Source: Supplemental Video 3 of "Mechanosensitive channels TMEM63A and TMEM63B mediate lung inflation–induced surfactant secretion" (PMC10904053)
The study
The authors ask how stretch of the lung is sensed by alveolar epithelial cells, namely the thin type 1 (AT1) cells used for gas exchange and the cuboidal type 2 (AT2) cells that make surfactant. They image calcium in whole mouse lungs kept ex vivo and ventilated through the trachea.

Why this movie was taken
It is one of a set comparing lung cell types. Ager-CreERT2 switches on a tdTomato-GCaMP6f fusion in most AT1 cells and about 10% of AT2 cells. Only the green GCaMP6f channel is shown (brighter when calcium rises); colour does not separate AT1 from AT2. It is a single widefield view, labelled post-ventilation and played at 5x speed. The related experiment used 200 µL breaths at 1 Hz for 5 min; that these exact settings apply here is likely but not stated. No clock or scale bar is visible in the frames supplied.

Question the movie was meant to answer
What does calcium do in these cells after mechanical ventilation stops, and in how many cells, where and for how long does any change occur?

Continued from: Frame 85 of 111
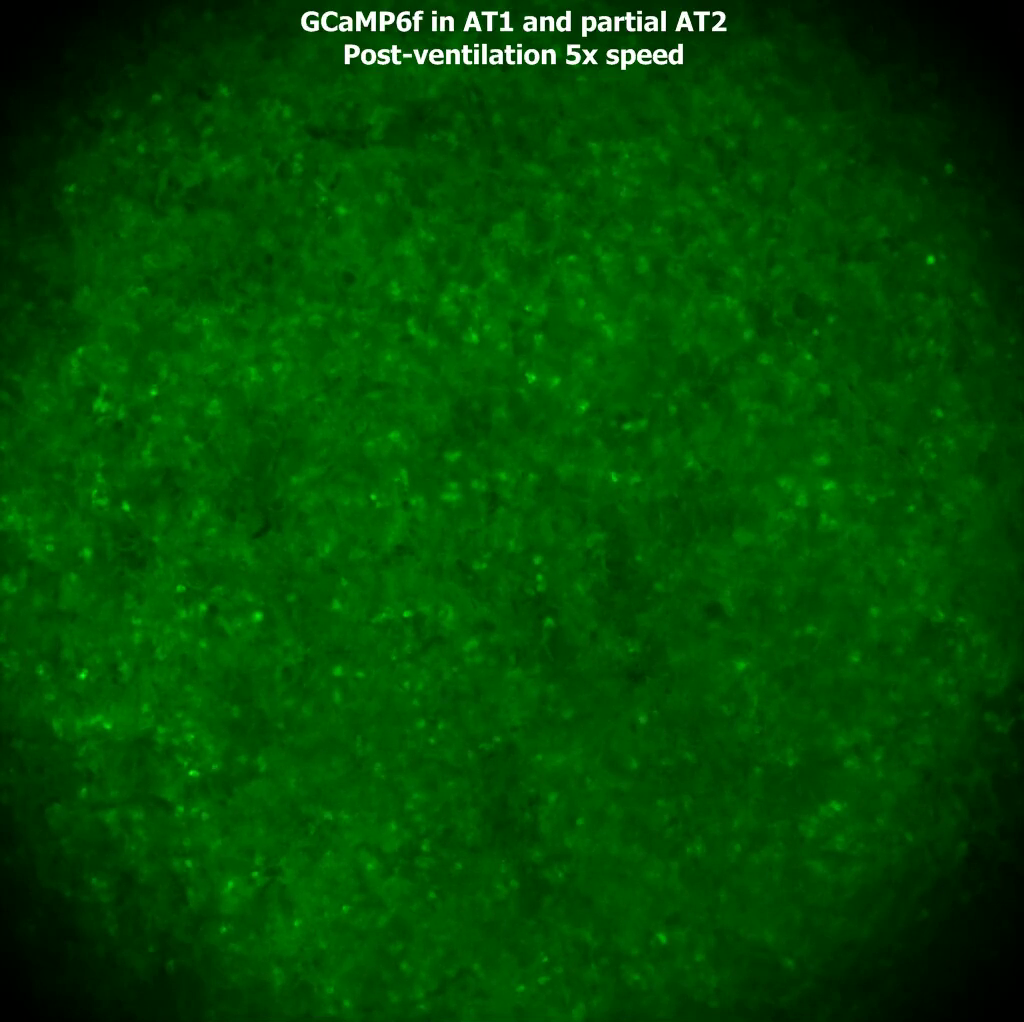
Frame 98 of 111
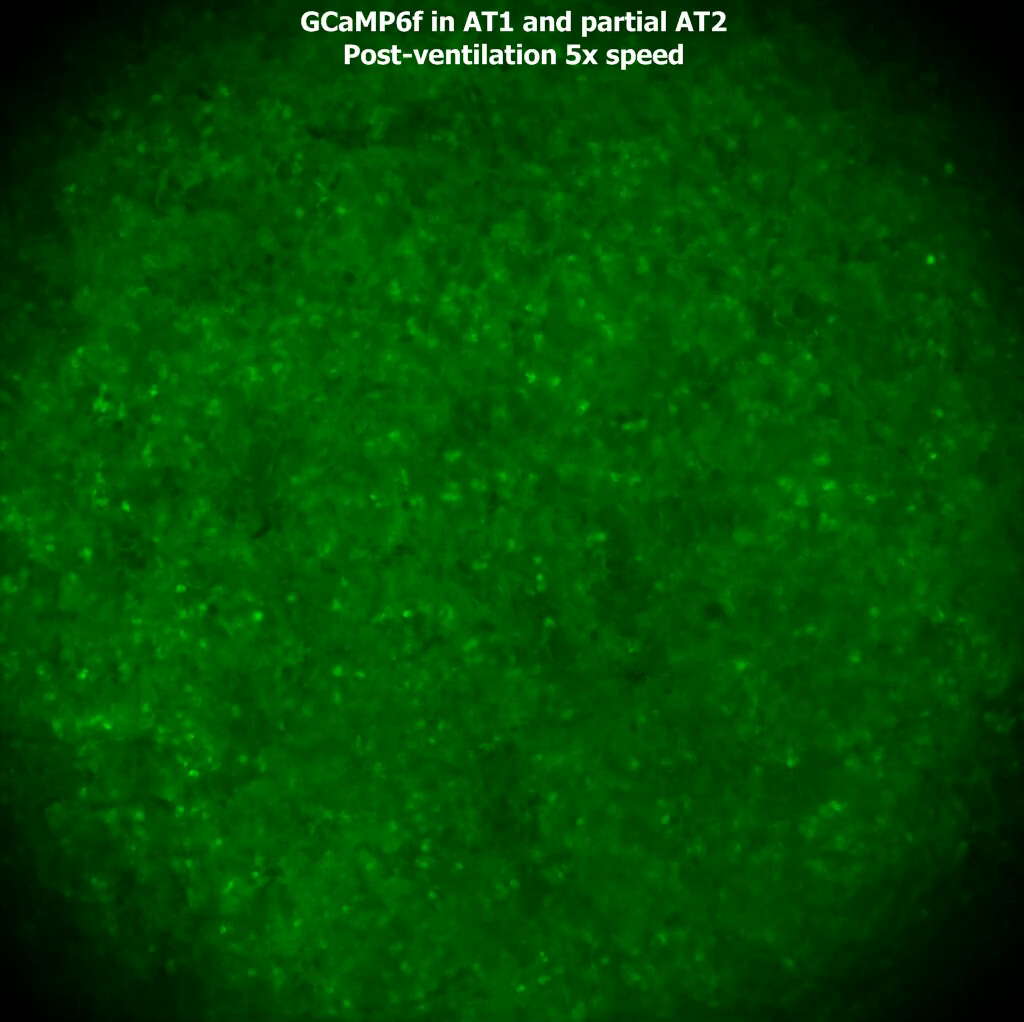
The alveolar epithelium keeps up its sparse, unsynchronised calcium activity, with about nineteen compact spots brightening and sixteen dimming. A compact cell in the central region holds a raised GCaMP6f signal early in the interval, then fades around the middle while nearby bright cells barely change. That local fall fits pumps returning calcium to stores or out of the cell better than bleaching or a focus shift. The late-rising cell beside the brighter patch is declining too, and the patch cell has left its plateau, so both second rises are transients.

Other cells rise clearly: one a little below the fading central cell more than doubles its signal above background, as does one toward the opposite side of the tissue, and another comes up near the lower margin. One of the upper-margin cells that fired much earlier brightens again, and the repeating cell below the patch rises a third time. No ordered brightening links these cells, which again favours independent activity over a wave through gap junctions or ATP.

Most compact cells and the AT1-like sheet signal remain level. Activity neither spreads nor stops, and its cause and the active cells' AT1 or AT2 identity remain open.

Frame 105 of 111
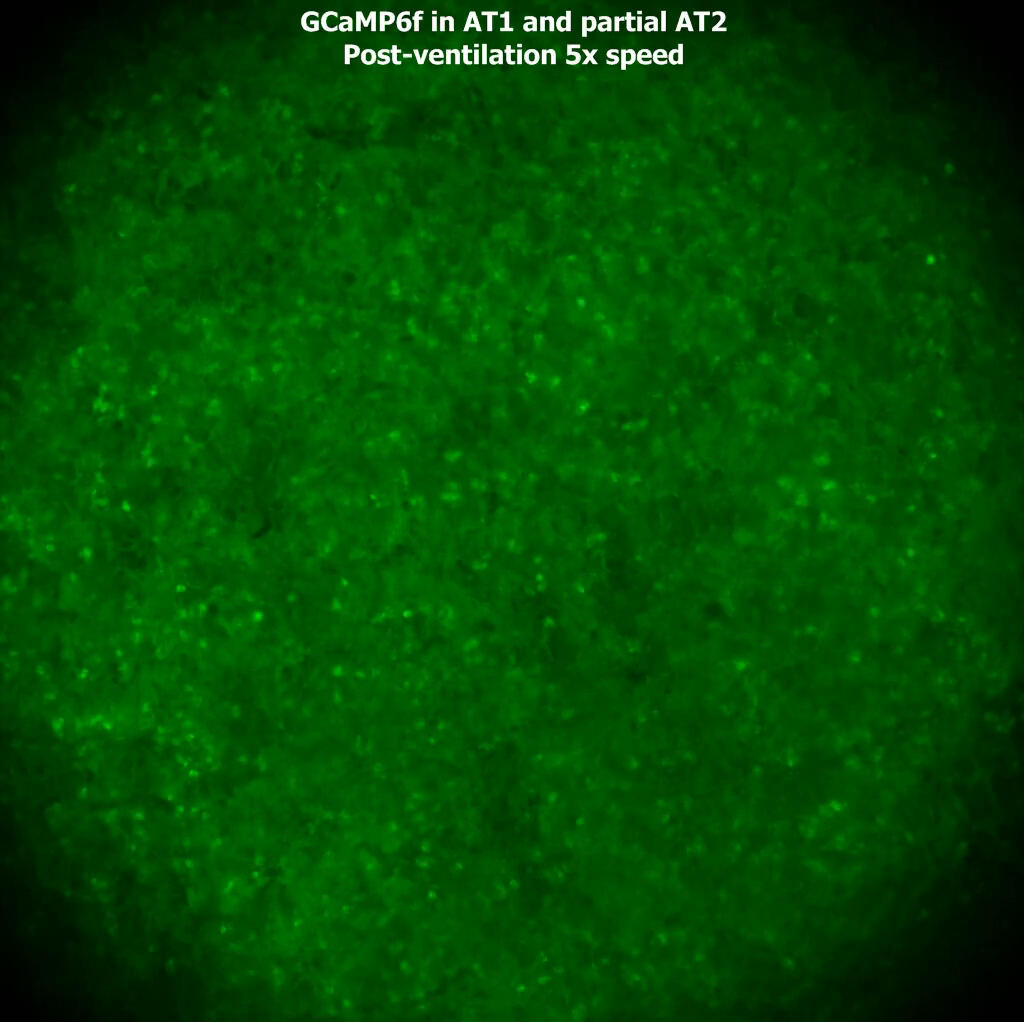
Sparse calcium activity continues through this short interval, with about seven compact spots brightening clearly and six dimming. A cell in the upper central region rises, another farther down the centre brightens at the very end, and a cell near the margin opposite the brighter patch, which was bright at the start of the recording and faded, becomes bright again. Such recurrence fits cells that can refill stores or reopen an entry pathway after each event.

The cell beside the brighter patch falls back to about the level it rose from, and the cell within the patch also dims, which completes most of their second transients as pumps clear calcium. Other compact cells there keep nearly the same GCaMP6f signal, and those bright throughout more likely differ in thickness or reporter amount than in ongoing spiking.

Allowing for the shorter interval, new rises come only somewhat less often than before, so activity has not ended, and so small a difference does not show that it is waning. The AT1-like sheet signal remains level, so there is still no sign of a delayed tissue-wide response.

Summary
AT1 sheets and surfactant-secreting AT2 cells line the air sacs and are stretched by each breath. In other work, stretched AT1 cells release ATP that raises AT2 calcium and promotes surfactant release (PMC5979391). Here, breathing movements have stopped and GCaMP6f reports what remains.

The sheet-like signal stays nearly level from frame 1 to 105, but scattered compact cells raise and clear calcium throughout. Some are already bright at frame 1 and dim by 37, as if caught late in an event, while a few others rise. New rises are most frequent between frames 37 and 49 and then continue, with falls roughly keeping pace. Some cells fire two or three times. Activity is still present at 105. Frame interval is not given, so durations in seconds cannot be stated.

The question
The movie answers much of it. After ventilation, calcium changes are confined to compact cells: about 140 of roughly 830 bright spots change clearly at some time, with some 20 to 40 raised at once, across the centre, margins and brighter patch. This is a minimum, since compression and blur hide weak events. A typical transient rises over about 6 frames and stays above half its height for about 16, and events recur to the end. Frames 1, 37, 49, 62, 85 and 105 show the turnover best. No tissue-wide surge or travelling wave appears. This movie has no pre-ventilation view, but in the study's companion movies of AT2 cells almost no spots change before ventilation (2 of about 1,430), whereas most do afterward (about 1,100 of 1,710). That favours ventilation as the trigger, though it compares single movies that may not share the same tissue.

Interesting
1. The active cells may be the labelled AT2 minority. The number active here is about 11 to 15% of that in the post-ventilation AT2 movie, close to the 10% of AT2 cells expected to carry the reporter, and the AT1-like sheets stay level. Moderately sure, since similar magnification and display scaling are assumed and AT1 calcium could be too dim to see in thin sheets. Test with AT1-only GCaMP, or stain the same cells after imaging. If they are AT2 cells, a lamellar-body dye could test for surfactant release.

2. Active cells fire out of step. Neighbours peak together no more often than chance, although one adjacent pair near a margin rises in sequence around frames 13 to 31. Coupling may be weak, or intervening AT2 cells may be unlabelled. Fairly sure of asynchrony, unsure of cause. Test in an AT2-labelled lung with cross-correlation, with and without apyrase or a gap-junction blocker.

3. Some cells repeat. One beside the brighter patch peaks around frames 39 and 84, one within it around 59 and 81, and one below it three times. Fairly sure of the recurrence, unsure whether these form a lasting excitable subset. Test with longer recordings normalised to tdTomato, and with store depletion or removal of external calcium to find the source.

